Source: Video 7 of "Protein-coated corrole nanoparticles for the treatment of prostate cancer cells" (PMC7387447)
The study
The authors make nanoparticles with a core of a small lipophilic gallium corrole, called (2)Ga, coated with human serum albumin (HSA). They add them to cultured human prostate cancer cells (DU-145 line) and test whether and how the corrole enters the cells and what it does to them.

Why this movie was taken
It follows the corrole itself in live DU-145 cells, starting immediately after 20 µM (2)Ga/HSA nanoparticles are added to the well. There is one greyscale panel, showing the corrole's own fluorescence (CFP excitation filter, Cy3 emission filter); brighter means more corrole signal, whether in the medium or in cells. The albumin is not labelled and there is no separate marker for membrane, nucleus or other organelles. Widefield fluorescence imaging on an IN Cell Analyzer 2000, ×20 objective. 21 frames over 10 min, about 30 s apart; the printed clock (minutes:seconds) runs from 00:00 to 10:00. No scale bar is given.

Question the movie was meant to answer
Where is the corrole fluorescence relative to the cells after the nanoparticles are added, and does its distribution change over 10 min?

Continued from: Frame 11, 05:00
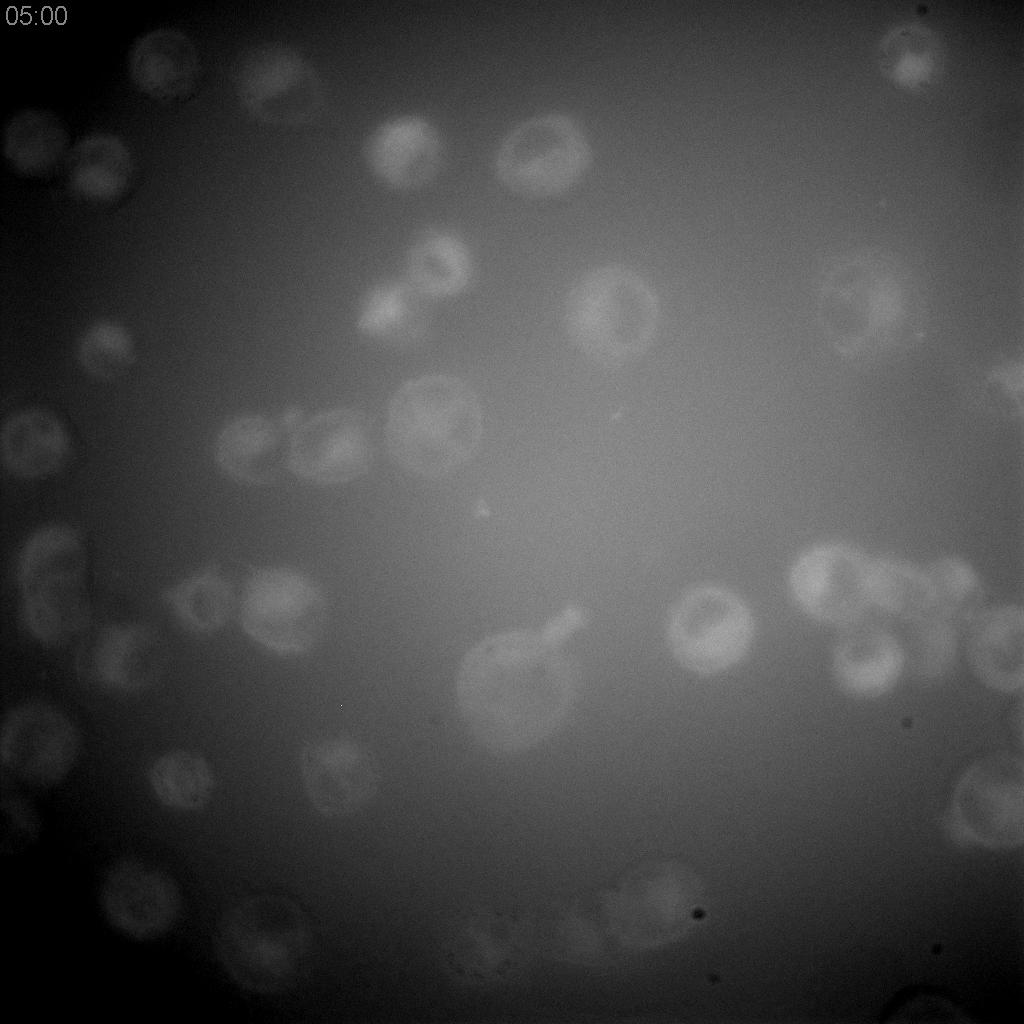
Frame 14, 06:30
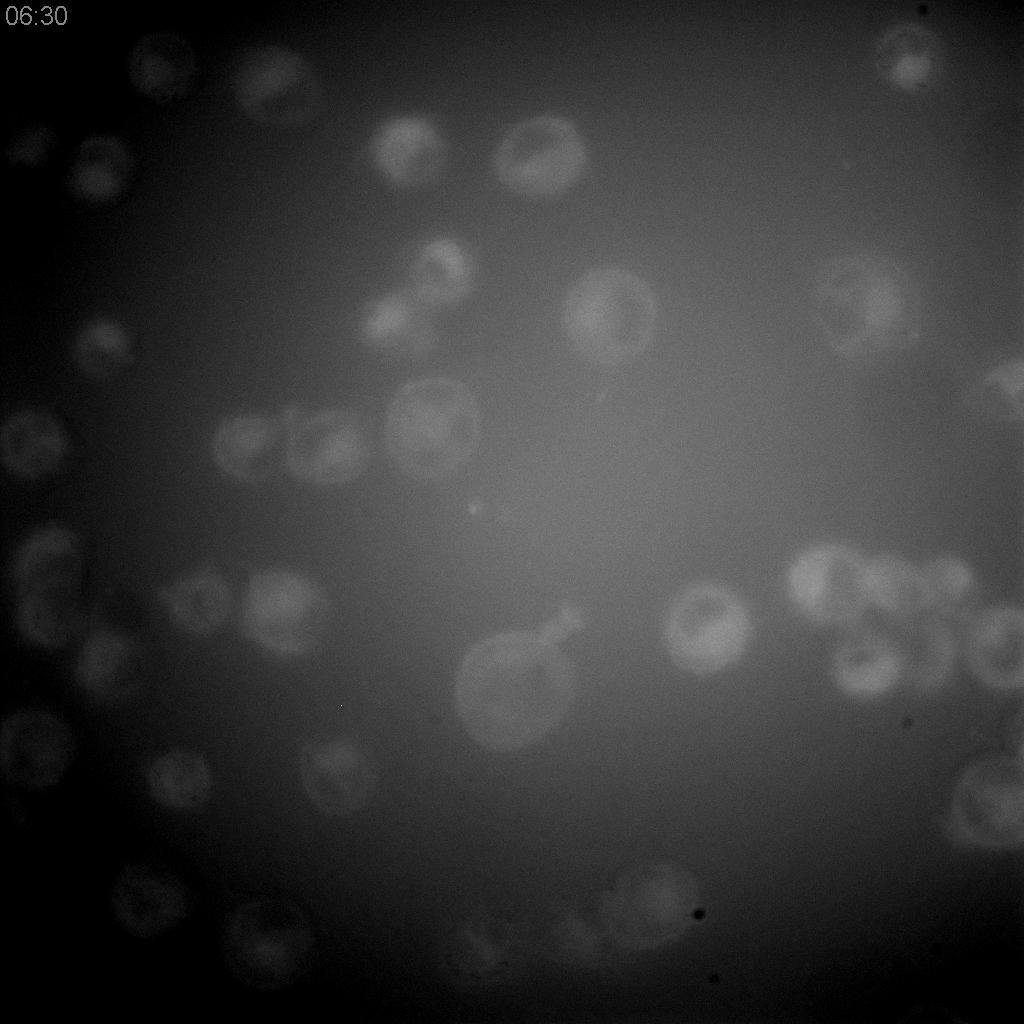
The cells hold corrole in the same pattern, cytoplasmic haze around a darker compartment, and their excess over the medium has not changed measurably since 05:00, so net loading has reached a plateau. Cells and medium lost nearly the same amount of brightness, and cells at the poorly lit margins sank toward black. Export would have narrowed the difference between cells and medium; a falling background or display offset is likelier.

The rounding of spread cells is nearly complete. The elongated cell near the lower edge now has a compact, round outline, and the large lower-central cell is a smooth disc with roughly 40% less area than at 00:00. That cell and the last cell of the three-cell chain show thin rims again around hazy interiors, so their surfaces still carry corrole. The softer rims I noted at 04:00 were probably partly focus or a thin, retracting edge rather than membrane emptying into the cytoplasm.

In the upper-centre pair, the upper cell's even ring has become a bright cap above an off-centre dark core, probably from further rolling. The lobed body on the large lower-central cell has faded relative to that cell and looks thinner. It may have tilted out of focus or lost corrole, and the movie cannot separate these. There are still no clear intracellular puncta.

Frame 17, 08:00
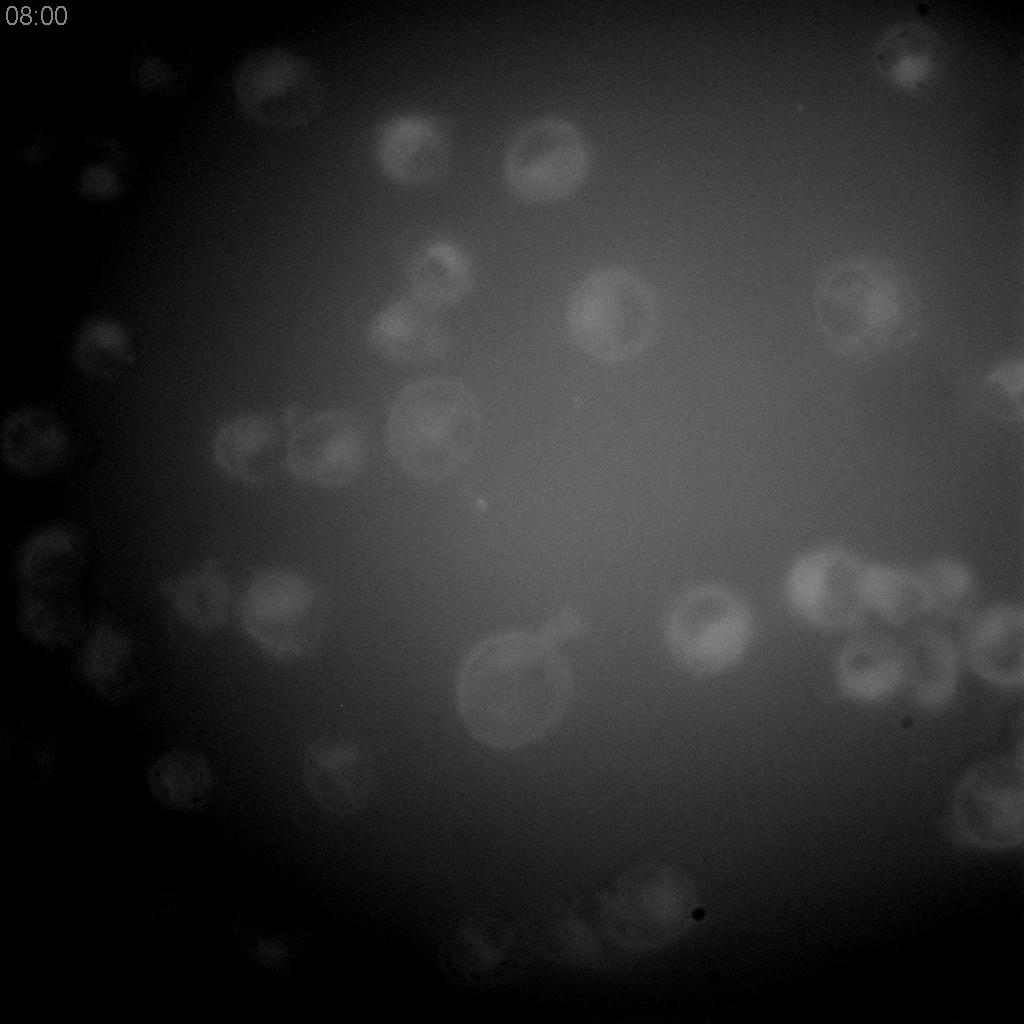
Corrole uptake remains on its plateau: the medium still glows, and the best-lit cells keep similar contrast against it, with a thin rim, hazy cytoplasm and a dark compartment. Their excess over the medium is level or slightly lower than at 06:30. Exchange between the albumin-bound supply and the cell membranes may be near balance, but bleaching, or slow uptake hidden by it, would look the same. The supply has not run out.

Several cells at the lower-left margin have almost vanished, but their medium fell to black with them, mostly between 07:00 and 07:30. This is loss of detectable signal, not evidence of lysis, detachment or corrole export.

The lower-left cell of the right-hand cluster now shows a dark core more fully ringed by haze, and its right neighbour has a clearer rim and crescent. Small rotations or focus shifts explain this more simply than new redistribution. The large cells that had rounded up stay compact, and none has spread again. The lobed body stays against the large lower-central cell, fainter and less distinct. No clear puncta have appeared, though this resolution cannot exclude small endosomes.

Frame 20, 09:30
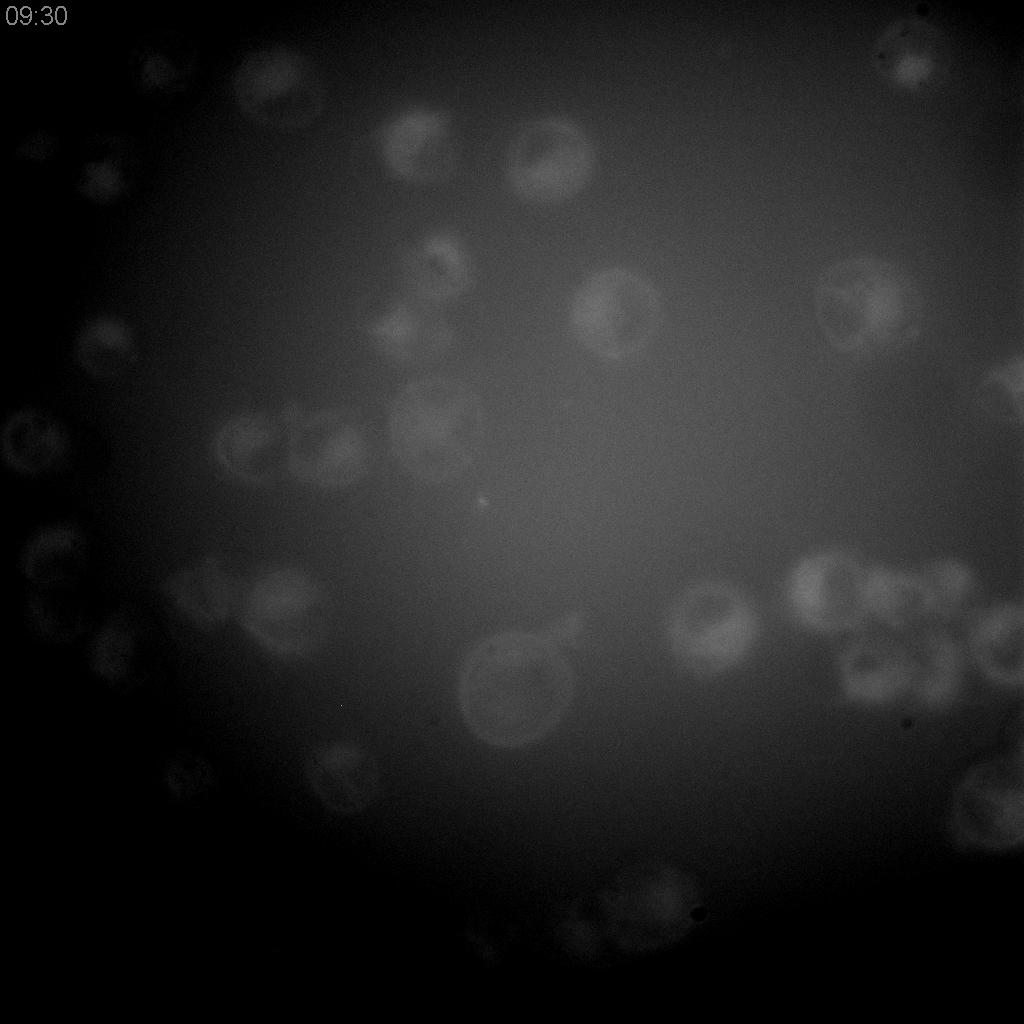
The cells still hold corrole in the same places, with no visible new redistribution: cytoplasmic haze beside a dark compartment, and a thin rim at the surface of several large cells. The isolated cell beside the right-hand cluster keeps its dark zone and bright cytoplasm, and the cluster's left cell keeps its crescent. This stability suggests corrole is retained by internal membranes or proteins while exchanging slowly, if at all, with a nucleus-sized compartment.

Loading remains unequal. The large lower-central cell and the last cell of the three-cell chain exceed their medium by only about half as much as the cluster's left cell; differences in membrane content, permeability or focal position could explain this. A stable pattern under changing brightness cannot distinguish equilibrium from slow uptake.

Since 08:00 the excess over the medium has slipped in most cells, by about a tenth in the cluster's left cell and a fifth or more in parts of the chain, while the large cell near the right edge held steady. Bleaching, rotation or focus would explain an uneven loss; some corrole leaving cannot be excluded, but nothing shows it. Medium and cells dimmed together, so the further loss of lower-left cells does not show export or death. The upper-centre pair moved slightly, still together. No clear puncta have emerged, leaving endocytosis unsupported but not excluded.

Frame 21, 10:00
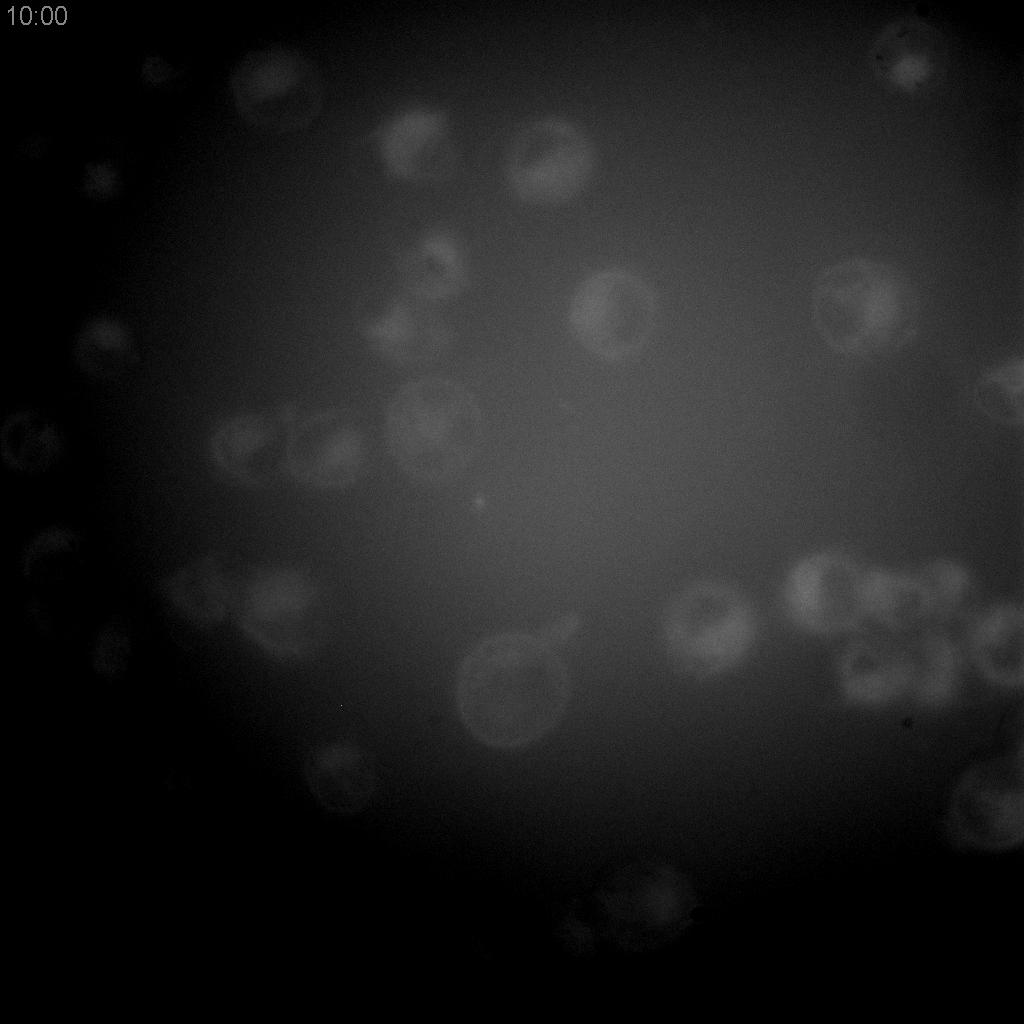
The DU-145 cells finish the ten minutes with corrole in the same layout: hazy cytoplasm beside a darker, probably nuclear compartment, plus a thin rim on several large cells. The isolated cell beside the right-hand cluster and the cluster's left cell keep their dark zones and bright cytoplasm, so no new redistribution is visible in this interval. The small lower-left cell has nearly vanished, but its poorly lit neighbours and medium dimmed too, so this is no evidence of export or lysis.

The body on the large lower-central cell remains a single tapered projection pointing away from it, which fits a tethered bleb or a process left by the retracting cell better than loose fragments.

Overall, corrole moved from a mainly surface rim into the cytoplasm, rising against the medium until about 05:00, and then stayed put. Over the same minutes the spread cells lost their processes and rounded up, and they end compact, so loading and a change in cell shape ran together; the movie does not show that one caused the other. Membrane partitioning is a plausible route, but with unlabelled albumin and limited resolution, endocytosis of intact particles remains possible here. The medium still glows, so the external supply was not exhausted.

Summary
(2)Ga is a lipophilic corrole kept dispersed by albumin. Cells could acquire it by endocytosing particles, or it could leave the albumin and partition into membranes. At 00:00 the DU-145 cells, many rounded but some still spread, were darker than the glowing medium, many with a thin bright rim, so corrole probably reached the surface almost at once. Between 00:30 and 01:30 bright patches and haze appeared inside, earliest in some small round cells. By 02:00–04:00 slower and larger cells showed the same layout: hazy cytoplasm beside a darker, probably nuclear compartment. Excess over the medium levelled off near 05:00, and the layout persisted to 10:00 with no clear puncta. Corrole therefore probably collects in cytoplasmic membranes or on proteins there. A related gallium corrole in DU-145 cells was found mainly in ER and lysosomes after 24 h (PMC6381154).

While corrole loaded, mainly up to 05:00, spread cells lost thin processes and rounded up; three large ones lost roughly 40–50% of their projected area.

Brightness of medium and cells swung early, then faded together from about 04:00, mostly as a uniform offset. Mixing, display scaling and bleaching could contribute, so exact kinetics and export cannot be read.

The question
Largely answered for location. Corrole fluorescence begins mainly outside the cells with a rim at many surfaces (00:00), appears inside within about 90 seconds (01:30), and by 04:00 occupies the cytoplasm around a darker compartment, which is largely maintained at 06:30 and 10:00. The redistribution is real: near the field centre the medium is equally bright at 00:00 and 05:00, yet cells go from darker than it to brighter. Widefield light still blurs surface with interior, and the movie cannot give the amount, the organelle or the entry route.

It also cannot show the albumin, but companion movies with FITC-albumin can. There, most in-focus cells stayed dark for albumin against bright medium at 9 and 19 minutes while corrole accumulated around a dark nucleus-like area. That favours corrole leaving its coat at the surface over bulk uptake of whole particles, though a little endocytosed or quenched albumin could be missed. A later paper on a transferrin-coated gallium corrole describes this sequence: release at the surface, entry into the plasma membrane, then internal organelles (PMC9841519).

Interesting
First, a dark compartment persists beside bright cytoplasm in many cells, even when cells seem to roll. I am fairly confident of the exclusion and that it is the nucleus, less so of the organelles that hold corrole at ten minutes; confocal imaging with nuclear and organelle dyes would test both.

Second, spread cells round up as corrole enters. In the companion calcium movie at the same dose, the calcium indicator rises steeply from about 01:30 to 04:00 and many outlines are blebbed by 10:00, while cells given albumin alone show no such rise and keep their shapes. A calcium-driven contraction or loss of adhesion is therefore plausible, with moderate confidence, since these are different cells and this movie has no control of its own. Imaging corrole, calcium and cell outline together, with and without calcium outside, would test it.

Third, cells load unequally: the isolated upper-centre cell was bright by 01:30, while the large lower-central cell later exceeded its medium by only about half as much as the brightest cluster cells. Membrane content, permeability, viability or focus could explain this; z-stacks with a viability dye would help. The small body beside that large cell filled brightly by 01:30, became lobed by 04:00 and was tapered and fainter by 10:00, perhaps a bleb or a process left by the retracting cell, with low confidence. A membrane dye and untreated controls would test this.

